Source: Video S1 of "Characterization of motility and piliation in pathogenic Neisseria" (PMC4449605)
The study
The authors track live Neisseria gonorrhoeae and N. meningitidis on coated glass and image their type IV pili, the thin surface filaments needed for twitching motility, to characterise movement and piliation in the two species.

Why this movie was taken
It is the N. gonorrhoeae example, strain FA1090, with no mutation or drug treatment stated; a separate movie shows N. meningitidis. Live bacteria were stained with DyLight 488 NHS-ester, an amine-reactive dye that labels both the cell and its pili, and placed in broth at 37°C on poly-D-lysine-coated glass. TIRF illumination excites dye only within about 100 nm of the glass. A single pilus cannot be told from a bundle, so the authors say "visible filaments". The stain fades during imaging. Single greyscale panel, bright is dye; clock in seconds at upper left, 0 to 9.970 s over 179 frames (about 0.056 s apart). Scale bar 5 µm.

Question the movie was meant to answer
Does the bacterium change position, are filaments visible around it, and if so how many, where, and how do they change over time?

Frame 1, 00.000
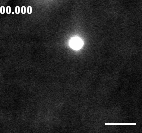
The system is a single *Neisseria gonorrhoeae* coccus or diplococcus and the type IV pili on its surface. Each pilus is a helical polymer of the pilin PilE, only about 6-8 nm wide but often microns long. From other work, the ATPase PilF drives pilin assembly from the inner membrane, the fibre exits through the PilQ pore, and PilT powers disassembly. A pilus that has stuck to a surface and then retracts pulls the cell towards its anchor; several pulling in different directions produce a tug-of-war, giving short, changing runs called twitching. The dye reacts with amines on cell and pilus alike, so the movie can test whether the cell moves and whether filaments extend, shorten or swing around it near the glass.

At time zero, one heavily labelled bacterium lies at or close to the glass, with no neighbour pulling on it. Its saturated disc, about 2.4 µm across, hides any division between paired cocci and probably overstates the cell's size. No discrete filament can be resolved. A faint, diffuse haze reaches further from one side than the others, but it is most likely light scattered from so bright a cell: in the companion *N. meningitidis* movie a similar band extends beside a stationary cell that shows no filament. The haze is therefore no evidence of pili, and whether this cell is piliated is still open.

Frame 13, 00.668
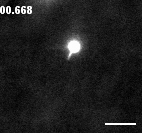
The gonococcus is probably being winched along the glass by a type IV pilus that has stuck at its far end. A filament is visible beside the cell at 0.11 s, too soon for its full length to have been assembled at the roughly 0.9 µm/s measured for gonococcal pili (PMC8914258), so an existing fibre probably dropped into the thin illuminated layer. It is lost for one frame, then its tip stays almost fixed from 0.22 s while the cell travels on towards it, about 0.6 µm over the whole interval and nearly along the filament's axis. The cell centre-to-tip distance falls from roughly 2.9 to 2.3 µm, about 1 µm/s, in the range known for PilT-driven retraction. Drift alone would not readily explain a stationary tip, although the motor itself is not visible.

The cell seems to rise or tilt slightly off the glass as the pull starts: its saturated disc narrows from about 2.5 to 2.1 µm between 0.06 and 0.45 s, too quickly for dye fading. The filament meanwhile brightens, probably because tension lays more of it near the glass or because fibres bundle, which also argues against a drop in illumination. This settles the earlier doubt: the cell is piliated, with at least one visible filament.

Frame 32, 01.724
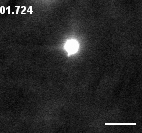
The filament keeps shortening at about the same rate, but it now hauls the cell less effectively: its far end comes in towards the gonococcus as well. From about 0.84 to 1.39 s the cell centre-to-tip distance falls by roughly 0.5 µm, again near 1 µm/s, then almost stalls as a stub. The visible tip retreats about 0.3 µm of this and the cell advances about 0.2 µm. The simplest reading is that the tip was slipping while PilT kept depolymerising the fibre. Part of the tip lifting out of the illuminated layer could also mimic shortening.

After about 1.56 s the cell shifts more abruptly, roughly 0.3 µm in under 0.2 s and mostly across the filament's axis. This pilus alone therefore probably did not drive the step. A second, unresolved pilus may have pulled, or another tether may have released.

The cell's saturated disc also widens from about 2.1 to 2.5 µm despite dye fading, suggesting that the cell has been drawn closer to the glass.

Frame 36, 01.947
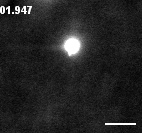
The gonococcus has nearly paused, with its visible pilus now a passive stub. The cell creeps only about 0.1 µm, slightly away from the stub, and the stub's tip shifts roughly with it at an almost constant 1.7 µm from the cell centre. A tip still gripping the glass would have stayed put, so this supports the earlier reading that it had lost its hold, although glare from the cell makes the tip hard to place. Retraction of this fibre has stalled, or whatever shortening remains is hidden under the saturated cell.

The saturated disc widens a little more, to about 2.6 µm, so the cell is probably still settling onto the glass. A faint streak roughly at right angles to the stub and the broader haze opposite it both strengthen as the cell brightens. That, and their unchanging directions, mark them as scattered light rather than pili, so neither shows that another pilus is pulling here. The small shift is no more than a cell jiggling on its tethers would make.

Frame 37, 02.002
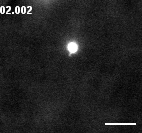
The gonococcus has abruptly lifted or tilted away from the glass, probably because a tether holding it down let go. In a single 0.055 s step its saturated disc shrinks from about 2.6 to 1.7 µm, and the haze and faint side streak fade with it. Bleaching is too slow for this, and the steady background argues against a lamp flicker. A rise of only tens of nanometres would dim the cell this much, because the illumination decays so steeply with height.

The disc's centre shifts about 0.25 µm towards the visible pilus, while that pilus's tip stays put. At nearly 5 µm/s, this is faster than usual PilT retraction, so elastic recoil or rolling of the cell is more likely; uneven dimming could account for some of it. The still-visible stub, now clear of the cell's glare, must remain near the glass. Its stationary tip weakens my earlier view that it had lost its grip: it may have stayed attached or reattached.

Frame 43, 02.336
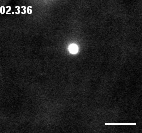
The gonococcus is probably pulling itself in again on the short pilus, which then disappears from view. From 2.00 to 2.28 s the stub's tip stays fixed to within measurement error while the cell advances on it. The centre-to-tip distance falls from about 1.4 to 1.1 µm, close to 1 µm/s, as PilT-driven retraction against an anchored tip would produce. This makes my earlier picture of a passive, ungripped stub unlikely from 2.00 s onward: the tip was held, or had regained its hold.

The cell also jitters sideways between frames, so it is probably on a loose or elastic attachment.

The stub fades from about 2.17 s and is gone at 2.34 s, when the cell sits roughly 0.15 µm back from its closest approach. The tip may have let go, allowing opposing pili to recoil the cell, but this step is no larger than the jitter. Full retraction beneath the cell, or the fibre lifting out of the illuminated layer, would look similar. No discrete filament is now visible, which does not mean the cell lacks pili.

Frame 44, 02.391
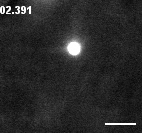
The gonococcus has probably dropped or tilted back towards the glass, partly reversing the lift at 2.00 s. In one 0.055 s step its saturated disc widens from about 1.7 to 2.2 µm, still short of the 2.6 µm before the lift. Fading dye cannot brighten a cell, though a brief rise in illumination is not excluded. PilT retraction at about 1 µm/s could reel in some 55 nm in this time, enough to matter in so thin an illuminated layer, but a loosely tethered cell could also bob this far passively. The centre moves only about 0.15 µm, within the earlier jitter, so there is no clear travel along the surface.

The broad haze and the faint flank streak return in step with the cell's own brightness and in their old directions, as scattered light would, so they reveal no new pilus. The short pilus does not reappear, but at its last length of about 1.1 µm it would now be hidden by the larger disc.

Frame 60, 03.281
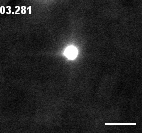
The gonococcus is travelling again, probably hauled by pili that are hidden by its own glare. It covers about 0.8 µm in 0.89 s, roughly 0.9 µm/s. The run is uneven, slow at first and over 1 µm/s in the last 0.3 s, but it settles into one general direction, well beyond the earlier jitter, and its speed fits PilT-driven retraction. The path runs obliquely, between one flank and the side where the short pilus last lay. Several pili pulling at once, with the cell following their combined force, would give such a path, but so would a single pilus along it. No filament or anchored tip is resolved during the run, so slow drift on a loosened tether remains possible.

By 3.28 s the cell's rim juts out in two places, on the leading flank and lower on the same side, perhaps the bases of short pili emerging from the glare. The faint flank streak moves with the cell and keeps its direction, as scattered light does, and so adds no evidence. The saturated disc reaches about 2.3 µm, hinting that the cell is again closer to the glass.

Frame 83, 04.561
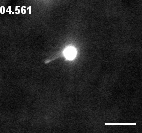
The gonococcus has stopped travelling and is laying at least one long pilus onto the glass. Its centre ends only about 0.2 µm from where it began. Two filaments show first. A short one on the lower leading side reaches about 2.0 µm from the cell centre at 3.45 s and withdraws to about 1.6 µm by 3.73 s, while the cell stays still; at over 1 µm/s this fits PilT retracting an ungripped fibre, though lifting of its tip would look similar. A long one reaches about 4.5 µm from 3.62 to 3.73 s. It lies along the faint flank streak but is brighter and ends sharply, so it is a real pilus where the streak alone was not; it is gone from view in the next frame.

At 3.95 s an isolated spot appears about 4.5 µm away, and the shaft then fills in back towards the cell. An existing fibre has therefore probably stuck by its far end and settled into the illuminated layer; growth from the cell would not light the tip first. It could be the same fibre, swung about 20°. By 4.56 s the shaft seems to split towards the cell, suggesting two or more pili that meet near the tip.

The tip holds still, and the cell-to-tip distance stays nearly constant for 0.6 s. Either PilT is not retracting this filament or other tethers balance its pull.

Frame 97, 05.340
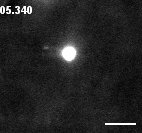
The gonococcus keeps a long pilus, or a bundle, extended without retracting it, while the fibre apparently lets go of the glass, swings and settles elsewhere. The tip holds its place until about 4.84 s, when the shaft is visibly curved. A strongly pulled fibre should be straight, so of the two earlier explanations for its constant length, an idle PilT motor now looks likelier than a balanced tug-of-war. This would be unusual: in other work, free gonococcal pili began retracting with no detectable pause after extension (PMC8914258).

By 4.95 s the tip has jumped about 0.9 µm sideways, far too fast for growth or retraction, so it probably detached and was swept by thermal motion. No filament is visible at 5.06 s; by 5.12 s one lies just over 40° from the first direction, and it swings back about 10° to settle by 5.23 s. Its similar reach, about 4.2-4.4 µm whenever its end can be seen clearly, suggests the same fibre pivoting at its base, though a different pilus is possible.

At 5.34 s only the outer end remains visible, nearly in place: the tip is probably held near the glass while the shaft arches above the illuminated layer. The cell shifts only about 0.2 µm, so this pilus produces no clear travel.

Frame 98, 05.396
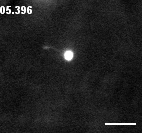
The gonococcus has again lifted or tilted away from the glass, much as at 2.00 s, while its long pilus stays near it. In one 0.056 s step the saturated disc shrinks from about 2.3 to 1.5 µm. The pilus's outer end keeps its brightness as the cell dims, which argues against a drop in illumination. The loss is lopsided: the edge opposite the direction of travel retreats by about 0.8 µm, the flanks by less, and the leading lower edge barely moves. The cell has probably rolled or tipped up on its trailing side, perhaps as a tether released. Its apparent shift of nearly 0.4 µm (over 6 µm/s) is therefore partly uneven dimming and too fast for ordinary PilT retraction.

The pilus tip stays in place, and a faint shaft now links it to the cell, supporting the earlier arched-fibre reading, although reduced glare helps reveal the inner part. The shaft is bent and its 4.2-4.4 µm reach has not shortened, so the pilus is probably slack rather than pulling.

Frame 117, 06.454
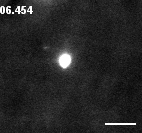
The gonococcus is being hauled by a new short pilus, while the long one appears to contribute little. By 5.73 s a stub has settled near the glass, reaching about 1.6 µm from the cell centre, beyond the glare that could have hidden it before. Its tip stays almost fixed as the cell closes to about 1.1 µm by 6.12 s, then the stub merges with the saturated disc. The cell itself advances at roughly 1 µm/s, as PilT-driven retraction against an anchored tip would produce. The step of about 0.4 µm just before 5.73 s was faster and came as the disc shrank, so tilting or recoil probably contributed.

The disc then widens from about 1.3 to 2.0 µm, so the pull probably also draws the cell down to the glass. Its pointed lower rim may be another pilus base or part of a paired coccus.

The long pilus's outer end does not move, and its distance from the cell centre falls only from about 4.4 to 4.1 µm because the cell travels mostly across that axis. With most of the shaft unseen, it may be a slack tether or a detached piece.

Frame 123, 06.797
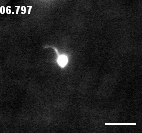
The long pilus is still joined to the gonococcus and is bowing slackly between the cell and a fixed outer end. Its shaft shows faintly at 6.57 s, disappears, then returns and fills in through 6.80 s, too fast for new assembly, so an existing fibre has settled into the illuminated layer. This makes my earlier suggestion of a detached piece unlikely.

The outer end stays put while the cell shifts about 0.4 µm sideways, mostly after 6.68 s and partly as its disc shrinks slightly. The straight centre-to-tip distance falls from roughly 4.0 to 3.6 µm, but along its curve the pilus still measures about 4.2 µm, close to its earlier reach. It is therefore buckling rather than visibly retracting. The cell does not move along the fibre's inner segment either, so an unseen pilus or a released tether probably moved it.

The brighter inner shaft may be nearer the glass or contain bundled pili.

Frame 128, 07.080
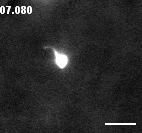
The gonococcus appears to be settling onto the glass on the side where its long pilus emerges, with no clear travel. From about 6.97 s the saturated disc spreads towards the pilus, widening from roughly 1.9 to 2.1 µm, while its opposite edge barely moves. The inner shaft brightens too, and by 7.08 s its base has become a saturated wedge. Fading dye cannot produce this, and the outer shaft does not brighten with it, so a general rise in illumination is unlikely.

The cell has probably tilted down and brought the pilus base deeper into the illuminated layer. Several pili lying together there, bundled or newly converged, would explain why the inner part is so much brighter than the outer; some added glare from the cell is also likely.

The fixed tip and persistent bend show that the outer segment is still slack. The length along the fibre stays near 4 µm, giving no clear retraction. If a pull is drawing the cell down, it probably comes from shorter pili near or beneath it.

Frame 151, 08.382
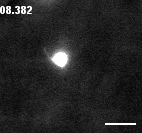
The gonococcus stays almost in place, drifting only about 0.3 µm, while its long pilus, still held at the outer end, probably flips its slack from one side to the other. By 7.31 s the bright inner shaft is gone, yet the cell's saturated disc has widened from about 2.1 to 2.5 µm. The cell has therefore come closer to the glass while most of the fibre probably arched above the illuminated layer. The saturated wedge shrinks to a shoulder on the rim as the cell brightens, which makes simple tilting a poorer explanation for it; a bundle or overlapping pili that then moved apart or lifted is likelier.

The outer end stays visible in place within about 0.1-0.2 µm, and at 7.87-7.99 s a faint shaft still joins it to that shoulder. The shoulder and shaft are lost by about 8.3 s. At 8.38 s a faint curved shaft runs from the same outer end to a new bulge about 55° further round the cell's flank, bowing the opposite way, so the switch took no more than about 0.4 s. The cell's pointed lower rim keeps its direction, so the fibre probably swung rather than the cell turning, though a second pilus is possible. Its traceable length is about 3.5 µm rather than 4 µm; hidden parts could explain this, so retraction is uncertain.

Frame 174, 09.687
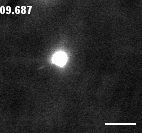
The gonococcus stays put while its long pilus apparently loses its outer hold and swings round to the lower flank. The outer end stays within about 0.2 µm until 8.84 s, when the shaft looks brighter and straighter, meaning it lies closer to the glass or has briefly tightened. One frame later, at 8.89 s, the fibre has gone, and at 9.34 s one appears about 60° away, looking slightly curved by 9.46 s. The tip would have moved over 3 µm in about 0.5 s, too fast for assembly or retraction, so detachment and thermal or fluid sweeping are likelier, though a second pilus is possible.

The cell's bulge, probably marking the pilus base, shifts the same way while its lower point stays fixed, so the fibre pivoted rather than the cell turning. Its reach is then about 3.6-4.0 µm, so if this is the same fibre, the earlier apparent shortening was probably hidden length, though slight regrowth cannot be excluded. Through 9.69 s mainly an outer segment shows, in the same place within about 0.2 µm, suggesting the tip has found a new hold near the glass. The cell shifts only about 0.1 µm; other tethers probably keep it in place.

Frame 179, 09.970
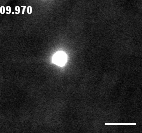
The gonococcus ends the movie parked, and its long pilus has probably lifted or swung out of the thin illuminated layer. At 9.74 s a faint shaft briefly links the cell's bulge to the outer segment, still reaching about 3.8 µm from the cell centre. This supports the reading that the segment belonged to an attached fibre. By 9.80 s nothing of it is visible, and no filament returns. PilT, at about 1 µm/s, could remove only some 0.06 µm between those frames, so retraction cannot explain the loss. Bleaching is too gradual, although a faded fibre is harder to detect.

The cell does not measurably move or recoil when the pilus vanishes, and its bulge and lower point keep their places. The fibre was therefore probably carrying little load, and other, unseen tethers probably hold the cell.

Across the movie, short pili shortened against fixed tips as the cell advanced, whereas the long one mostly bowed and swung without clear pulling.

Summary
The gonococcus moves by attaching type IV pili to the glass and, from other work, retracting them with PilT. At 0 s no filament is resolved. By 0.67 s the cell has advanced about 0.6 µm towards a filament whose tip, seen from 0.11 s, stays nearly fixed; they close at roughly 1 µm/s, as expected for retraction. The filament then shortens to a stub, with another probable pull at 2.00-2.28 s. Between 2.39 and 3.28 s the cell travels about 0.8 µm with no filament resolved, so unseen pili probably contribute. A long filament shows at 3.62-3.73 s, and one lies on the glass from 3.95 s, then swings and resettles by 5.23 s. At 5.73-6.12 s the cell closes on another short, fixed filament. The long one, meanwhile, bows slackly (6.80 s), flips its bend (about 8.0-8.4 s) and swings round (8.9-9.3 s), and is gone by 9.80 s. Sudden shrinkage of the saturated disc at 2.00 and 5.40 s suggests that the cell also lifts or tilts. After about 7 s it stays nearly parked, probably on unseen tethers.

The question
Partly answered. The cell clearly changes position: comparing 0, 4.56, 6.80 and 9.97 s, it ends about 3.6 µm from its start, moving in bouts. Filaments are clearly visible (2.00, 4.56, 6.80 s), usually none or one at a time; two coexist at 3.62-3.73 s and from 5.73 s, and the shaft at 4.56 s may contain more. Most resolved filaments emerge from the leading half of the cell, but at 6.80-7.08 s the long one leaves it roughly at right angles to the net travel. Short ones reach 1-3 µm from the cell centre and shorten, usually as it advances; long ones reach about 4-4.5 µm and bend, swing and disappear. The faint haze and flank streak that accompany the cell throughout are scattered light, not pili: they keep fixed directions and rise and fall with its brightness. The true pilus number remains unknown: bundles look single, pili outside the thin illuminated layer are missed, and glare hides the cell's surroundings. The PilT motor is inferred, not seen.

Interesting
1. Short pili shorten while the long one stays near 4 µm. In other work free gonococcal pili retract with no detectable pause (PMC8914258), so this one may be a jammed bundle, or retraction may be switched on separately at each pilus. Moderate confidence, as identity across gaps is uncertain. Test: image pili in depth alongside labelled PilT, and compare a *pilT* mutant, where shortening should stop but bending persist.

2. The resolved pili favour the leading half, and none is resolved on the trailing side, perhaps because active or adhesive pili cluster in front. Low confidence: this is one cell, one long fibre may account for several sightings, and glare could hide short trailing pili. Test: map pili around many cells at lower exposure and compare with their direction of travel.

3. The cell seems to lift or tilt within one frame (2.00, 5.40 s) while the visible pilus keeps its brightness. Tethers under load may snap, so pili would control height as well as travel. Moderate confidence in the height change, low in its cause. Test: measure height by interference reflection or two-angle TIRF, with unpiliated and *pilT* mutants as controls and a reference bead to exclude lamp or focus changes.

